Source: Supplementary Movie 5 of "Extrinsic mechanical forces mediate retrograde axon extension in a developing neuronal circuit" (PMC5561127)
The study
The authors film living zebrafish embryos while the olfactory placodes, paired clusters of neurons on either side of the brain, take shape. They ask how the cells move and how the first axons form.

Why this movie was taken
It is a long recording used to follow individual cells and their processes in an embryo with no drug or ablation treatment stated. The embryo was injected with mRNA for mbCherry, a membrane-targeted red fluorescent protein shown here in green. It outlines many cells; a few placode cells express more of it and look brighter. Single panel, dorsal view of the head. The dashed line marks the brain surface, with the brain (labelled) on its left. The recording runs from the 18-somite stage to about 26 h post fertilisation; the printed clock goes from 0 to 630 min, and the methods give 10 min between frames for cell movement films. The scale bar is probably 25 µm, as in the matching figure. Arrowheads were added by the authors.

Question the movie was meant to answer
How do the shapes and positions of placode cells and their processes change over time relative to the brain surface?

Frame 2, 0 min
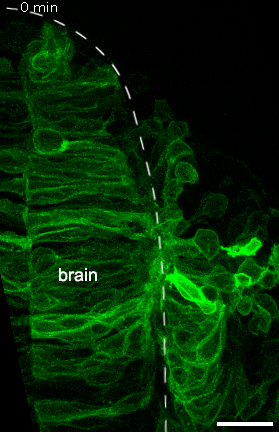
The olfactory placode is taking shape against the flank of the forebrain, and its neurons must link to the brain while the tissue is still moving. Membrane-targeted mbCherry outlines both tissues. In the brain, neuroepithelial cells stretch from the midline, their apical side, to the basal surface at the dashed line; a rounded cell at the midline is probably preparing to divide, as neural progenitors do there. Lateral to that surface lie looser, rounded or polygonal cells, and further back a compact group of elongated cells that may belong to the eye.

From other work, placode precursors start as an elongated field beside the brain and converge into a compact cluster, whose early neurons send axons into the brain. An axon could form by a growth cone advancing from a stationary soma, or by the soma moving away while its tip stays attached. Tracking both ends of single cells against the brain surface can separate these.

At 18 somites, one strongly labelled placode cell is a thick spindle about 25 µm long, its medial end at or very near the brain surface and bearing short, filopodium-like spikes. It has no thin axon yet. A second bright cell, more lateral, points a short process toward the brain.

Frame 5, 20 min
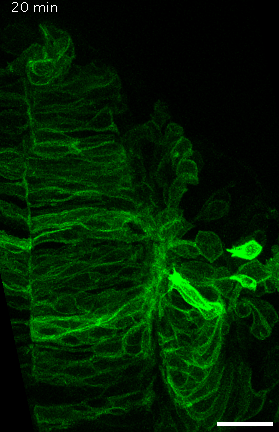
Neural progenitors keep dividing in the brain while the placode cell's contact zone stays in place. The rounded midline cell has divided, confirming the earlier guess: by 10 min two round daughters sat side by side along the apical surface, and by 20 min only elongated profiles remain there. Both daughters lay at the midline, so both probably kept apical contact and are re-extending into the epithelium.

The bright spindle-shaped placode cell keeps its medial end beside the brain surface, while its short protrusions change: a forward-pointing spike lengthened at 10 min, then shortened. This suggests actin-based filopodia sampling the surface, without net advance. The cell's lateral end reaches only a few micrometres further out, too little to show that the soma is moving away, and no axon has formed.

More laterally, one bright cell has become a fuller teardrop, and a small rounded cell now tapers toward the brain. Both may be polarising medially, though a focal shift could contribute.

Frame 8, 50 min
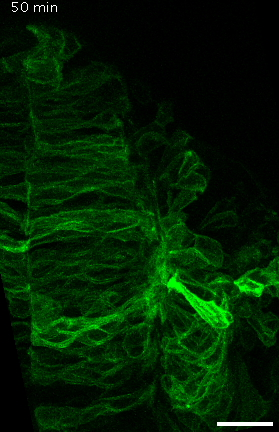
The strongly labelled placode cell is starting to separate a soma from a medial neck, as expected of a cell about to form an axon. Its medial end stays beside the brain surface, while its lateral end moves outward and the cell lengthens from roughly 27 to 32 µm. The medial half thins and the lateral half swells, most clearly from 40 min, probably as nucleus and cytoplasm shift away from the brain. This first favours soma displacement over growth cone advance, but a few micrometres are not decisive, and the neck is still too thick to call an axon. Short filopodia persist at the tip, so it remains active while holding its place.

The lateral teardrop cell was not stably polarising, as I had suggested: it retracts its process by 30 min, is a smooth sphere beside a smaller, fainter body at 40 min, and is gone by 50 min. Death with fragmentation, or mitotic rounding followed by exit from the focal plane, could explain this.

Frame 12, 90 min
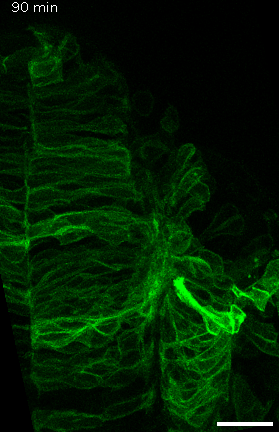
The brightly labelled placode structure keeps its medial end near the brain while its soma region moves further out, so the neck becomes longer and more distinct. Its lateral limit shifts outward by about 6 µm and its medial tip by roughly 3 µm, so the stretch is modest and the tip is not perfectly fixed. Filopodium-like spikes at the tip turn over, prominent at 60 to 80 min and short by 90 min, without net advance into the brain. The neck is still thick, not a thin axon.

A bright membrane now divides the swollen end into two compartments, emerging by 80 min. No rounding preceded it, so two overlapping labelled cells sliding apart is more likely than division; my earlier lengths for a "single" cell may therefore combine two.

More laterally, another bright cell extends a slender process toward the placode at 70 min, then partly withdraws it, suggesting exploratory protrusion rather than stable polarisation.

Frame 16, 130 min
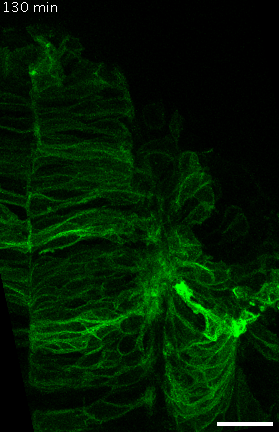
The labelled placode cell refines its medial neck while holding its tip beside the brain, but its soma hardly moves away during this interval. The neck narrows from about 5 to 3 µm between 90 and 110 min and becomes irregular by 130 min, when the tip looks blunt and swollen. Tip and soma edge both shift only 2 to 3 µm, of which the brain's own drift accounts for roughly 1 µm, so this is thinning with little elongation. Membrane and cytoplasm are probably being redistributed along a tethered process that is not yet a slender axon.

The swollen end resolves further into two bodies: a dimmer soma joined to the neck, and a compact, bright lateral body that contracts from 120 min and extends a short process outward. This supports two overlapping cells rather than division, so earlier outward lengths overstated the displacement of the neck-bearing cell.

Further lateral, bright cells give way to small round fragments from 110 min, suggesting cell death, although debris drifting through the focal plane is possible.

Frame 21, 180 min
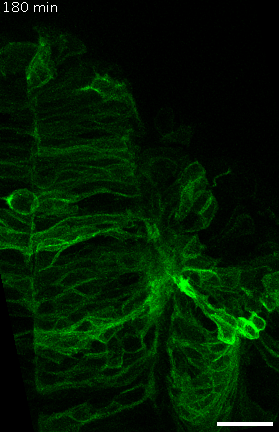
The labelled placode structure now elongates mainly from its soma end, supporting soma displacement over growth cone advance. The near soma moves outward and backward by roughly 5 to 6 µm, mostly between 130 and 160 min, and the lateral body moves further out, while the tip stays beside the brain surface. Tip to soma edge grows from about 31 to 36 µm. The presumed eye tissue touching the somata also shifts outward by 2 to 3 µm, so the somata may be carried or pulled by a moving neighbour rather than crawling; the movie shows only the coincidence. Filopodia at the tip keep turning over, including a thin forward spike at 160 min, without lasting advance.

From 150 min the neck is bounded by parallel membranes, and a membrane subdivides the soma region by 170 min, so two cells with aligned processes may be travelling together. The separate lateral body opens into rounded compartments, possibly clustered or dying cells.

In the brain, a midline progenitor that is rounded at 150 min with a thin basal process divides: two round profiles overlap there at 160 min and both are re-extending by 170 min. The round cell just across the midline at 180 min is therefore a neighbour entering mitosis.

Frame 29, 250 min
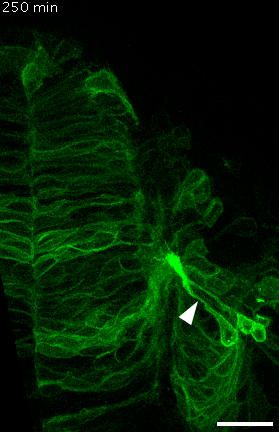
The labelled placode neurons now have recognisable thin axons, and in this interval the medial ends do much of the lengthening. The posterior soma barely moves, while the labelled tip shifts about 12 to 15 µm forward and medially along the brain surface, bringing tip to soma edge from roughly 36 to 50 µm. A narrow protrusion reaches about 15 µm ahead of the old thick ending at 190 min, branches into filopodia by 210 once that thick ending has moved up behind it, sends a longer spike at 220 that retracts by 230, and leaves a broad, growth cone-like ending by 250. Distal extension therefore adds to the earlier soma displacement, so my view of a tip held in place was too strict. Entry into the brain is not clear.

The wide neck resolves into two slender processes sharing this ending, supporting two aligned cells. One, at the arrowhead, leads to a teardrop soma; the other runs toward the lateral bodies, making at least one of those probably a neuron rather than dying.

In the brain, the round cell across the midline becomes a pair at 190 min, consistent with division.

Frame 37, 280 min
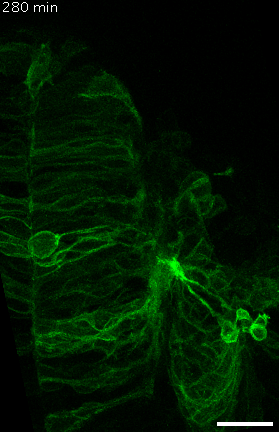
The two placode neurons pause in net elongation in this dorsal view while their endings explore the brain border and their axons become more distinct. Tip to soma edge stays near 50 µm and the teardrop soma barely moves, so neither soma displacement nor distal advance adds visible length here. Growth in depth would be missed: in other embryos olfactory axons first climb dorsally between the placode and brain basement membranes (PMC11666240). By 270 min the compact ending has splayed into filopodia pointing forward and toward the brain. Most shorten by 280 min, leaving a small medial tuft at the brain's edge, as if a growth cone were sampling local cues; it has not clearly entered.

The two axons can be traced separately closer to this ending, which supports two cells. The second runs toward the nearer lateral body, probably its soma, though the junction is not resolved. The first soma looks rounder by 280 min, perhaps partly because its neck leaves focus.

In the brain, a pair of round profiles at the midline at 260 min suggests one division, and another progenitor rounds from 270 min, with thin processes leading basally, probably entering mitosis.

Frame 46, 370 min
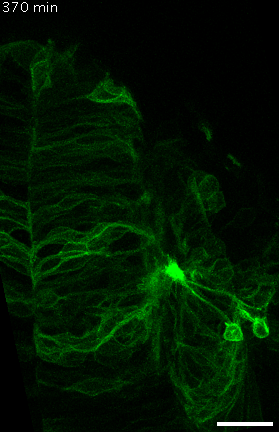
The two placode neurons hold their axon endings at the brain border and separate soma from axon more sharply, with little net growth visible from above. The near soma shifts only about 2 to 3 µm, and tip to soma edge stays at roughly 45 to 50 µm. Their shared ending reaches medially at 300 min, raises forward filopodia at 310 to 320 min, and is a compact, bristly mass by 370 min. It is probably still sampling the border, with no clear entry into the brain.

The near soma rounds up against a thinner, straighter axon. The lateral cluster simplifies to one round soma whose thick process points along the second axon from 340 min. This makes it the likely second neuron, although a dim swelling on that axon at 300 to 320 min could be another soma. Some "bodies" I called separate were therefore probably parts of this cell, or cells that have left the focal plane.

In the brain, the rounded progenitor is lost among elongated profiles after 300 min, probably by dividing. Rounded cells also appear transiently in the presumed eye epithelium at 300 and 340 min, suggesting mitosis there.

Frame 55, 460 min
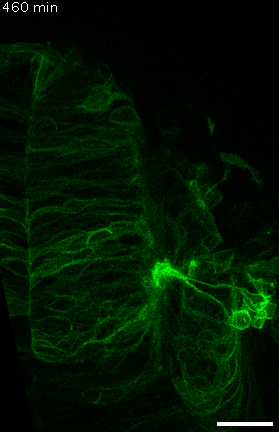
The placode neurons remodel their shared axon ending from a compact mass into a splayed and then hooked terminal that keeps exploring the brain border. It stays compact until about 390 min and spreads from 400 min, with filopodia reaching forward between 410 and 440 min. By 450 min a bright arm bends backward along the brain edge. By 460 min the medial edge lies about 4 µm closer to the brain after allowing for drift, and it overlaps the border, although entry is not resolved. The near soma shifts forward and outward by about 6 µm and briefly bears a medial spike at 420 to 430 min. Tip to soma edge stays near 50 µm, so little net length is added in this view.

The lateral cluster changes abruptly at 380 min, when the rod-like process beside the round soma gives way within 10 min to a larger, branched mass with outward spikes. The second axon then splits into at least two fine branches from 420 min, leading to several bodies. Labelled neighbours moving into view explain this better than growth so fast, so my count of two neurons was probably too low; several axons may share one bundle, as early pioneers and followers often do. A further bright ending, on a cell just anterior to the terminal, brightens from 380 to 390 min and may belong to another neuron.

In the brain, a posterior midline progenitor with a trailing basal process is rounded at 410 to 420 min and lost by 430 min, probably dividing.

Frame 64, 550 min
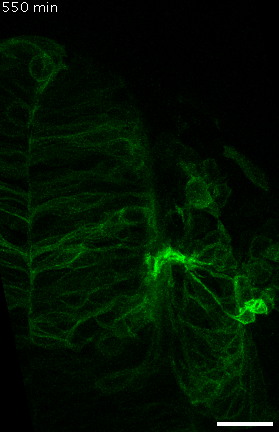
The placode axons keep their hooked ending along the brain border and draw it into a tighter common bundle. The backward-bending arm persists from the start of the interval, with short spikes until about 500 min; the ending briefly splays at 510 min and is a smoother hook by 520 min, probably because filaments on favourable substrate are stabilised and others withdrawn. From 510 min a separate small tuft lies a few micrometres further medially, overlapping the brain edge through 550 min, but entry remains unresolved.

The near soma moves outward by roughly 3 µm, and its axon, bowed at 480 to 500 min, straightens by 510 to 520 min, consistent with slack being taken up. Tip to soma edge now exceeds 50 µm, a modest gain from both ends. Several fine processes fan from the lateral end of the bundle, strengthening the case for multiple axons, although some somata leave focus.

Cells round up in the presumed eye at 490 to 500 min, one apparently splitting in two, and a cell at the brain's anterior midline is round by 540 to 550 min, probably for mitosis.

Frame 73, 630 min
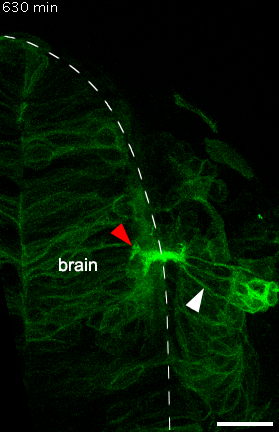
The placode axons now reach past the brain surface, fanning out while their shafts stay bundled at the border. The small medial tuft becomes continuous with the bundle by about 600 min and sends a spike forward along the brain edge at 600 to 610 min, which shortens by 630 min. Another arm points backward, so the hook I described was one arm of a branched terminal, probably several growth cones. The terminal (red arrowhead) now lies about 12 µm inside the authors' brain outline, the best evidence yet for entry, although depth overlap remains possible. After allowing for brain drift, it advances only about 2 to 3 µm.

The somata move forward by roughly 5 µm and gather into a compact group of several polygonal cells. They stay lateral while the brain, and the terminal with it, drifts 3 to 4 µm medially, keeping the axons (white arrowhead) stretched nearly straight; tip to soma edge reaches about 60 µm. At least three axons converge from the cluster. Over the movie, early tip retention with soma displacement and later distal growth both built these axons.

The anterior midline progenitor is still round at 560 min and loses that shape by 570 min, probably after dividing.

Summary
Olfactory placode neurons build a link to the forebrain while both tissues are still moving. Brightly mbCherry-labelled cells begin as what looks like one thick spindle about 25 µm long, its medial end beside the brain surface (0 min). Up to about 180 min, that end stays near the brain, turning over filopodia, while the soma region moves backward and outward and the structure stretches to about 36 µm. Cell bodies moving away from a tethered tip can therefore lay down the first length of process. From 190 to 250 min, the medial ending also extends about 12 to 15 µm along the surface, and thin axons separate from teardrop somata. From about 280 to 500 min, length seen from above stays near 45–50 µm while the shared, growth cone-like ending compacts, splays and, from about 450 min, hooks backward along the border. By 630 min, several axons about 60 µm long converge from a compact soma cluster, and their branched terminal lies about 12 µm inside the brain outline. Meanwhile, progenitors in the brain and presumed eye round up and divide.

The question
The movie answers partly. Spindle-shaped cells become neurons with lateral, rounded somata, thin axons and medial terminals. The 0 and 90 min frames, with 130–180 min, show the soma region moving away while the tip stays near the brain, as in the retrograde extension described in other embryos (PMC11666240). The tip is not perfectly fixed: by 250 min it has advanced along the surface. The 370 min frame shows round somata, thin axons and a compact ending at the border; 630 min shows a terminal beyond the outline. Overlapping cells make single-cell lengths and identities uncertain, and depth overlap could mimic brain entry. The presumed eye tissue beside the somata moves about 8–10 µm backward and 5–8 µm outward by 180 min, before subtracting about 3 µm of brain drift in each direction; its backward motion then stalls. This parallels the soma displacement, but without perturbation the movie cannot show whether somata are pushed, pulled or crawling.

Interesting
1. The shared ending lingers at the brain border for hours before lying inside it. The pause may be partly apparent, because axons in other embryos first climb dorsally between the two basement membranes, a direction hidden in this view. A wait for a ready-made gap is less likely, since the brain's entry point opened as axons arrived, and without laminin γ1 most axons stalled at the border (PMC11666240). Test: image laminin with single growth cones in three dimensions, and disrupt Cxcr4 or Netrin signalling.

2. Neighbouring cells keep their tips together while their somata separate, and several axons later form one bundle. Adhesion between early neurons could anchor tips or guide followers. Moderately sure, since overlap hides individual cells. Test: label single neurons in different colours, ablate the first, or disrupt adhesion molecules.

3. Basal processes of brain neuroepithelial cells appear to converge near the contact site at 90 and 250 min. They might mark or shape an entry point, but optic stalk folding could equally explain this. Low confidence. Test: three-dimensional imaging of both tissues, with and without the placode.

